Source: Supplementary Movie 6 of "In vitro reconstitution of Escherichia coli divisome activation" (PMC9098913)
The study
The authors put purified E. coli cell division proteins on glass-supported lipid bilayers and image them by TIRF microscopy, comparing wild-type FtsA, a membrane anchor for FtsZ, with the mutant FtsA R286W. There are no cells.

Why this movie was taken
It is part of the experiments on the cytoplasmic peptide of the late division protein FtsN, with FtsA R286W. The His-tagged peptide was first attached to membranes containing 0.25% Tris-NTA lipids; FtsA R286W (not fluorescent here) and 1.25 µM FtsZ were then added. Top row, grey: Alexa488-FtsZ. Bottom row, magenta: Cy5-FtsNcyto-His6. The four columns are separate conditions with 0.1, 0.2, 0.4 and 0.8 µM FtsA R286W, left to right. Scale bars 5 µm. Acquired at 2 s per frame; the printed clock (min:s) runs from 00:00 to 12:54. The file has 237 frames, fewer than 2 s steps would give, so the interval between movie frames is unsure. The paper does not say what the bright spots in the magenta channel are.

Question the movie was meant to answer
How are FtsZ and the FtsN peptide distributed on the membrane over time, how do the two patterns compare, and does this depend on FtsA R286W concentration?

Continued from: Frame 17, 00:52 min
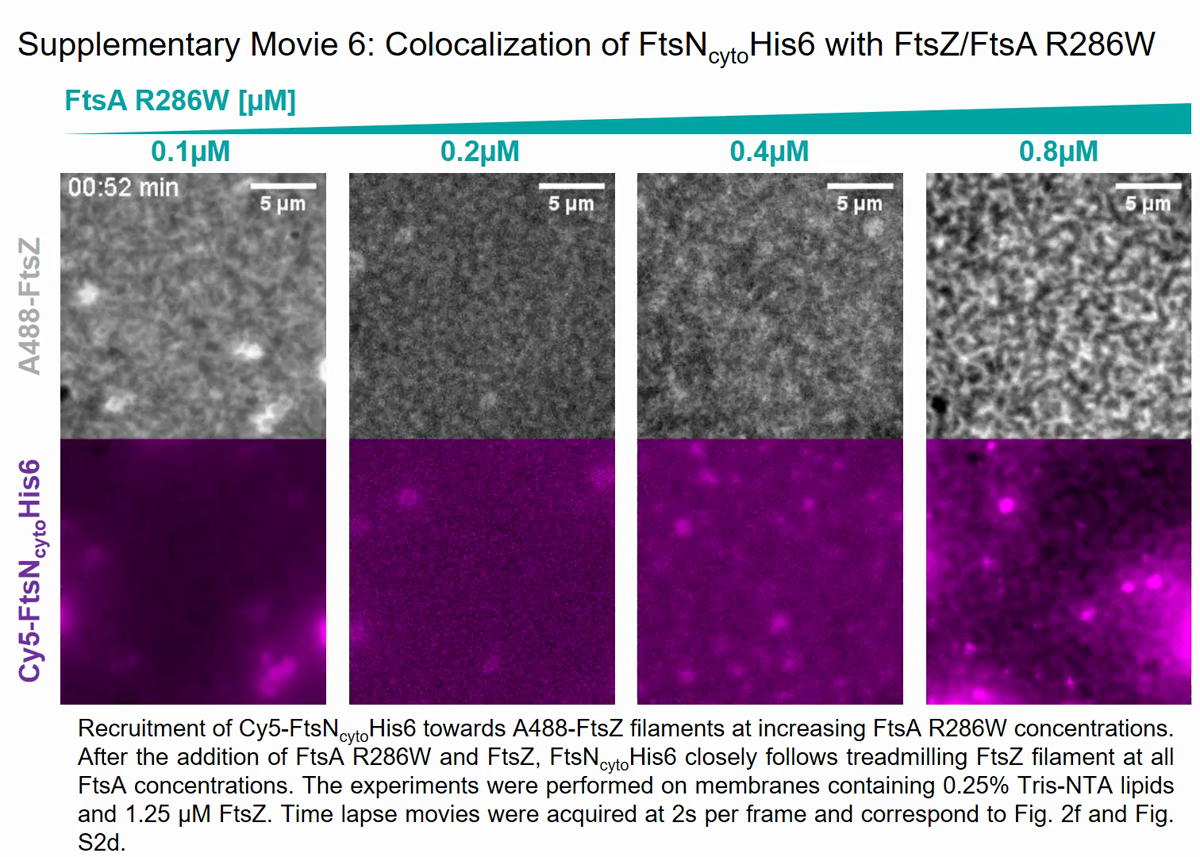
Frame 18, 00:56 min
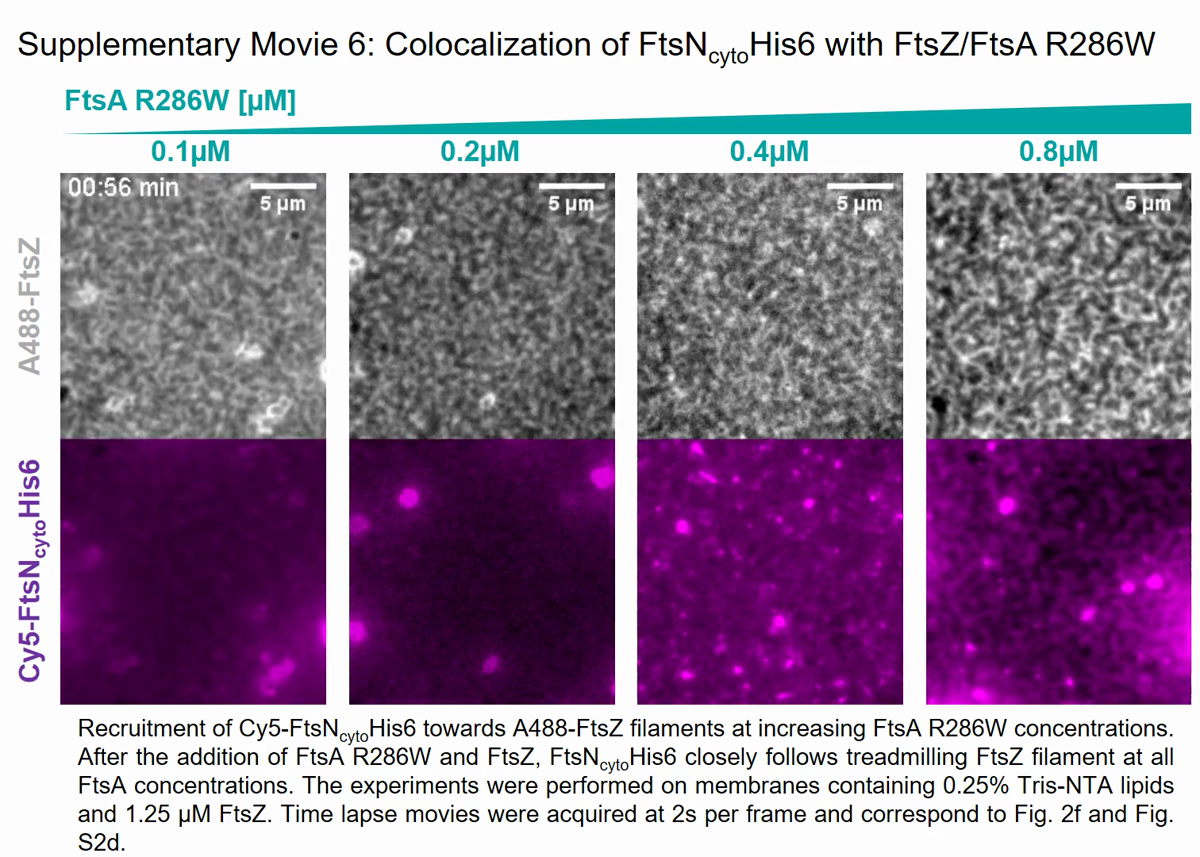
FtsZ is now a dense network of short, curved strands on all four membranes, so even 0.1 µM FtsA R286W anchors enough filaments to cover the bilayer. The meshes at 0.2 and 0.4 µM went from faint grain or cloudy patches to resolved strands within 4 s, while the peptide spots there also sharpened. Returning focus therefore explains this better than sudden assembly, and the earlier ranking of networks by FtsA concentration largely reflected focus.

At 0.2 µM, and less clearly at 0.1 µM, FtsZ outlines some bodies as small rings or loops, and several of these match filled Cy5-FtsNcyto spots. These are perhaps vesicles or membrane lumps with FtsZ around their edges, though residual defocus could also hollow the FtsZ signal.

Between the spots, the peptide already carries the FtsZ pattern on every membrane: the overlap is closest at 0.8 µM (correlation about 0.8) and partial at the other three (about 0.5 to 0.7). Peptide contrast is low, so the bright spots hide this by eye at 0.1 and 0.2 µM. FtsA R286W thus seems to recruit peptide to filaments from the first moment both can be resolved.

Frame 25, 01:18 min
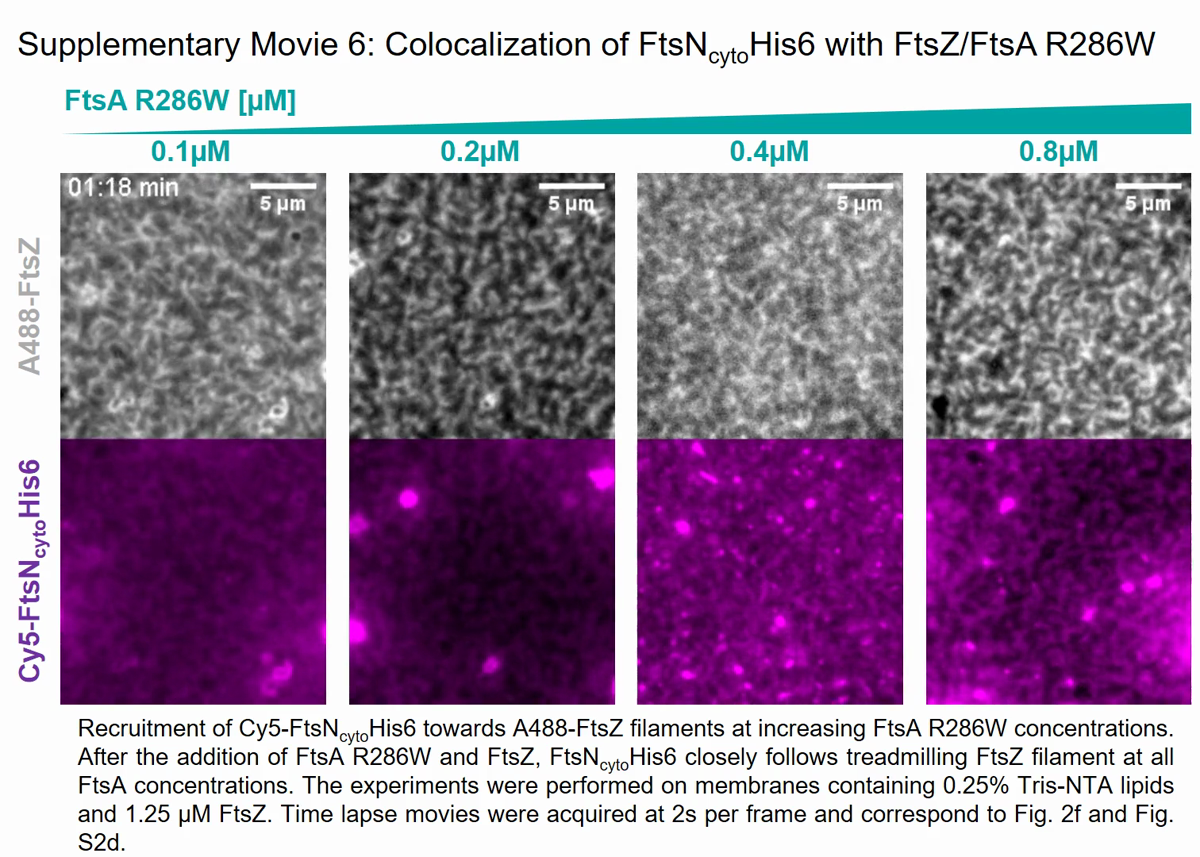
FtsZ is now reorganising within its network, with filaments probably growing and bundling. At 0.1 and 0.2 µM FtsA R286W, the fine mesh gradually coarsens over 22 s into thicker, longer, curved strands with wider dark gaps. The peptide spots at 0.2 µM stay sharp and in place meanwhile, so refocusing is a weaker explanation than before. The strands also change position around these fixed bodies. Treadmilling at the speeds seen in comparable assays could renew a micron-scale pattern in this time, but no strand can be followed here to prove it.

Cy5-FtsNcyto takes on the FtsZ pattern more strongly between its spots. The two meshes now overlap closely at 0.1, 0.2 and 0.8 µM (correlation about 0.8 or more) and nearly as well at 0.4 µM, and the peptide's contrast grows faster than FtsZ's. Mobile peptide is therefore probably still accumulating on FtsA along the strands, even with the least anchor.

At 0.4 µM FtsZ brightens and its strands lose contrast; the peptide's fine texture also softens slightly, so crowding, FtsZ in solution above the membrane or a small focus change could all contribute.

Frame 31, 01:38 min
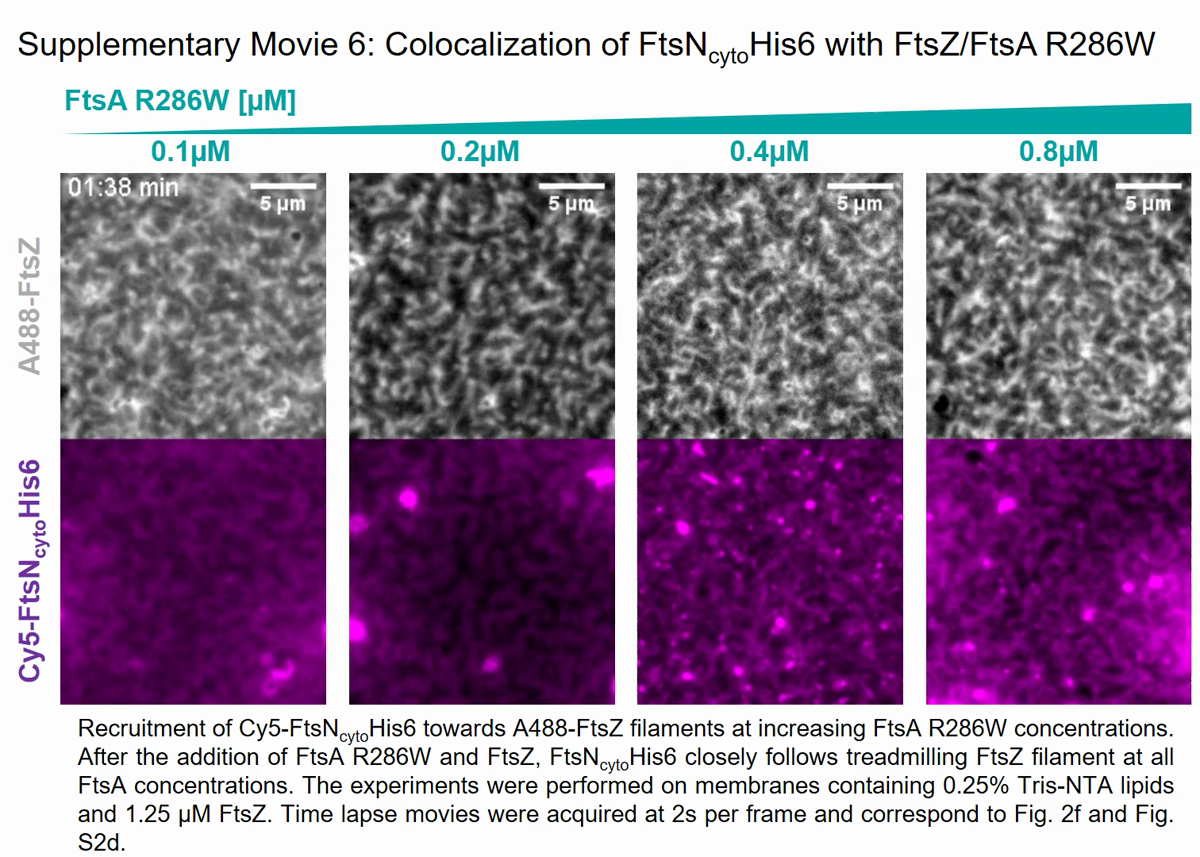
FtsZ at 0.4 µM FtsA R286W appears to sort from a hazy layer into distinct curved strands between about 1:24 and 1:32, but much of this is probably the membrane coming into better focus. Cy5-FtsNcyto sharpens in the same few seconds, its spots and the mesh between them alike, gaining nearly half again in fine contrast. The FtsZ-peptide overlap itself hardly changes across the step, so peptide did not suddenly join the filaments here; it was already on them.

At 0.1 and 0.2 µM FtsZ strands gain contrast or thicken more gradually, and the peptide mesh strengthens with them, as expected if filaments are bundling and mobile peptide binds FtsA along them, leaving less in the gaps. At 0.8 µM strands rearrange around a fixed dark spot while the peptide keeps a matching mesh.

Peptide therefore follows FtsZ at every concentration, strand by strand, with correlations of about 0.8 to 0.9. These values cannot rank recruitment, because peptide bodies, blur and display scaling differ between columns.

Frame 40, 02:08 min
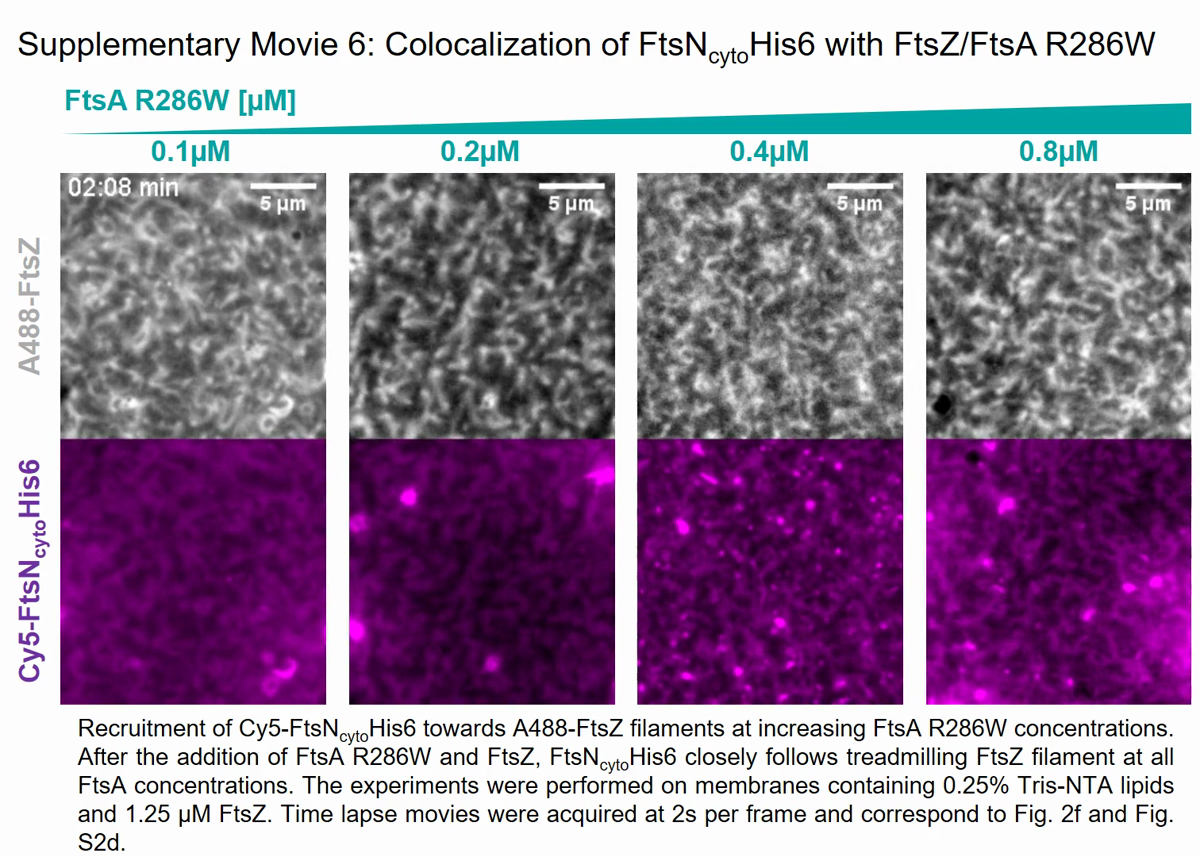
FtsZ keeps remodelling its network, and at 0.2 µM FtsA R286W short strands line up into longer ones. By about 1:52 a diagonal strand several microns long forms between shorter pieces. It is still recognisable at 2:08, while its neighbours rearrange around fixed peptide spots. At the tens of nanometres per second seen in comparable assays, tip growth would add less than a micron in 14 s, so existing filaments probably aligned or joined. Cy5-FtsNcyto carries a faint streak along the same strand, so peptide probably binds the FtsA under the new bundle within seconds of its appearing.

At 0.4 µM FtsZ strands sink back into haze from about 1:52, while the peptide's spots and fine texture stay nearly as sharp and still match what FtsZ pattern remains. Crowding by newly arriving FtsZ or a focus change in the FtsZ channel could explain the haze; loss of recruitment does not. At 0.1 and 0.8 µM strands reposition and the peptide moves with them, consistent with ongoing filament turnover.

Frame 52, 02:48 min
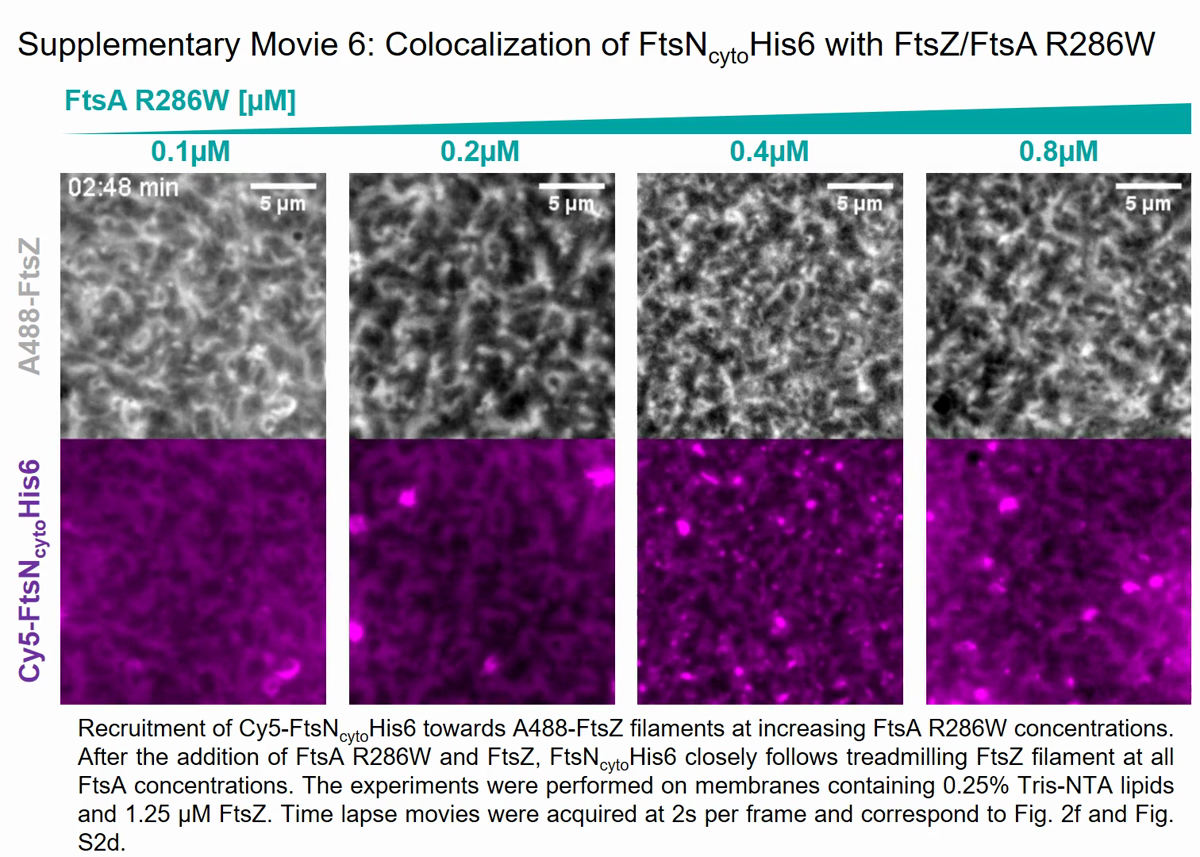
FtsZ keeps rebuilding its network rather than settling into fixed bundles. At 0.2 µM FtsA R286W the long diagonal strand curls at one end into a small loop by about 2:18 to 2:28 and is mostly rebuilt by 2:48, when only a fading remnant stands among a coarser, more crossed mesh with wider gaps. An elongated loop also closes nearby. Strand lifetimes of tens of seconds would suit treadmilling filaments that repeatedly align and separate, though no tip is tracked here. Cy5-FtsNcyto shows the same curl, remnant and loop, with dark gaps in the same places, as expected if mobile peptide rebinds FtsA wherever new filaments form.

At 0.4 µM FtsZ's haze clears between about 2:20 and 2:28, leaving distinct strands and a few small loops. The peptide sharpens slightly at the same time, so a focus shift, larger for FtsZ, is likelier than filaments reorganising at once. At 0.8 µM FtsZ also gains contrast abruptly near 2:15, then strands rearrange more gradually, some into a branching cluster, while the matching peptide mesh persists. At 0.1 µM both change little beyond local repositioning.

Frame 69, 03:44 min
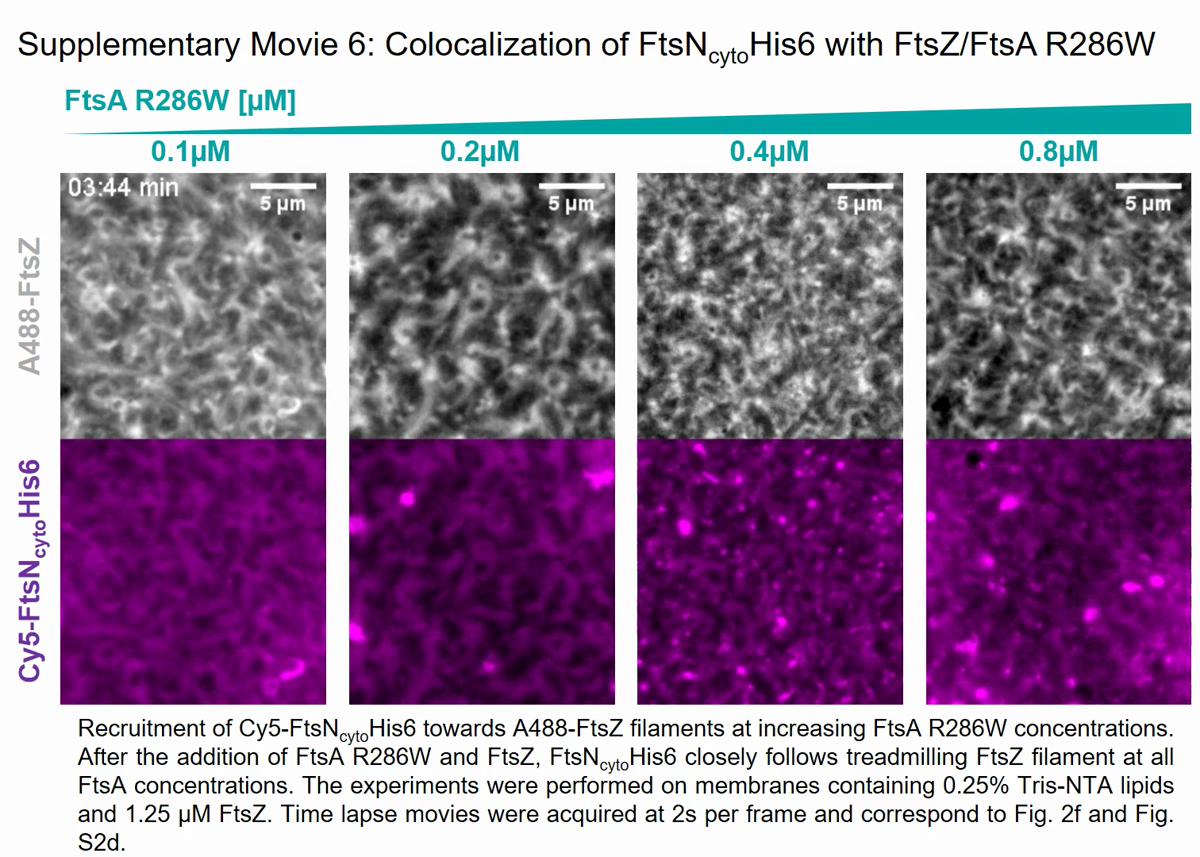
FtsZ goes on replacing its strands, but more slowly than before: early on about half of the pattern was lost in 50 s, whereas now most of it survives that long. Bundles are probably forming that outlive the filaments in them. At 0.2 µM FtsA R286W the crossed mesh of 2:48 gives way over tens of seconds to shorter curved strands, several small loops and, toward one edge, an X-shaped crossing of strands that is recognisable by 3:44. The peptide spots among them stay put. Curved filaments that treadmill and align can form such loops, although no tip movement is followed here.

Cy5-FtsNcyto changes alongside: at 0.2 µM it shows the same curved segments, loops and dark gaps, and at 0.1 µM its mesh is clearer and equally well matched (correlation about 0.9 in both, about 0.8 at 0.4 and 0.8 µM). Because the peptide pattern moves when FtsZ's does, it is following current filaments, not marking old filament positions.

At 0.4 µM FtsZ becomes slightly hazier again while the peptide's spots and fine mesh stay sharp, so FtsZ-channel focus remains a likely cause. At 0.8 µM strands rearrange gradually with the peptide mesh.

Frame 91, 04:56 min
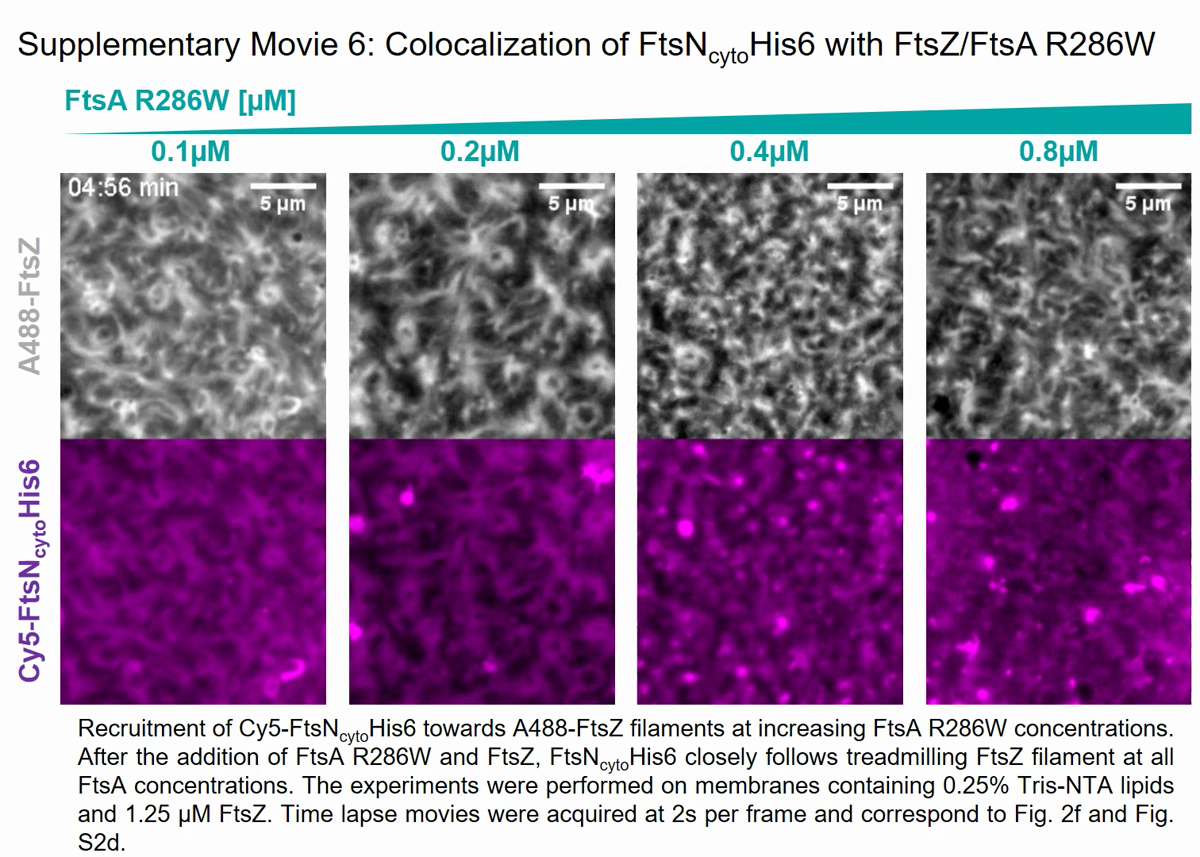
FtsZ is now gathering into longer, aligned bundles and more persistent loops. At 0.2 µM FtsA R286W the crossing near one edge grows into a branched junction that is clear by about 4:00, sharpens by 4:32 and still stands at 4:56, with fine, nearly parallel strands streaming from it and small rings nearby. The mesh has coarsened by roughly half since 1:24. Lateral attraction between curved, treadmilling filaments probably drives both forms; in other work R286W, which forms short oligomers instead of minirings, allowed FtsZ filaments to bundle (PMC5508204).

Cy5-FtsNcyto reorganises too: branched streaks and rings appear with the junction, in the same places, while the peptide spots stay put. The strand-level match (correlation about 0.9) shows mobile peptide following FtsA onto new bundles, though at lower contrast.

At 0.1 µM FtsZ curls into clearer loops and the peptide mesh matches them. At 0.4 µM FtsZ coarsens modestly, but the peptide spots blur from about 4:00, so softer focus explains part of it. At 0.8 µM FtsZ contrast changes little, so bundling does not simply rise with FtsA.

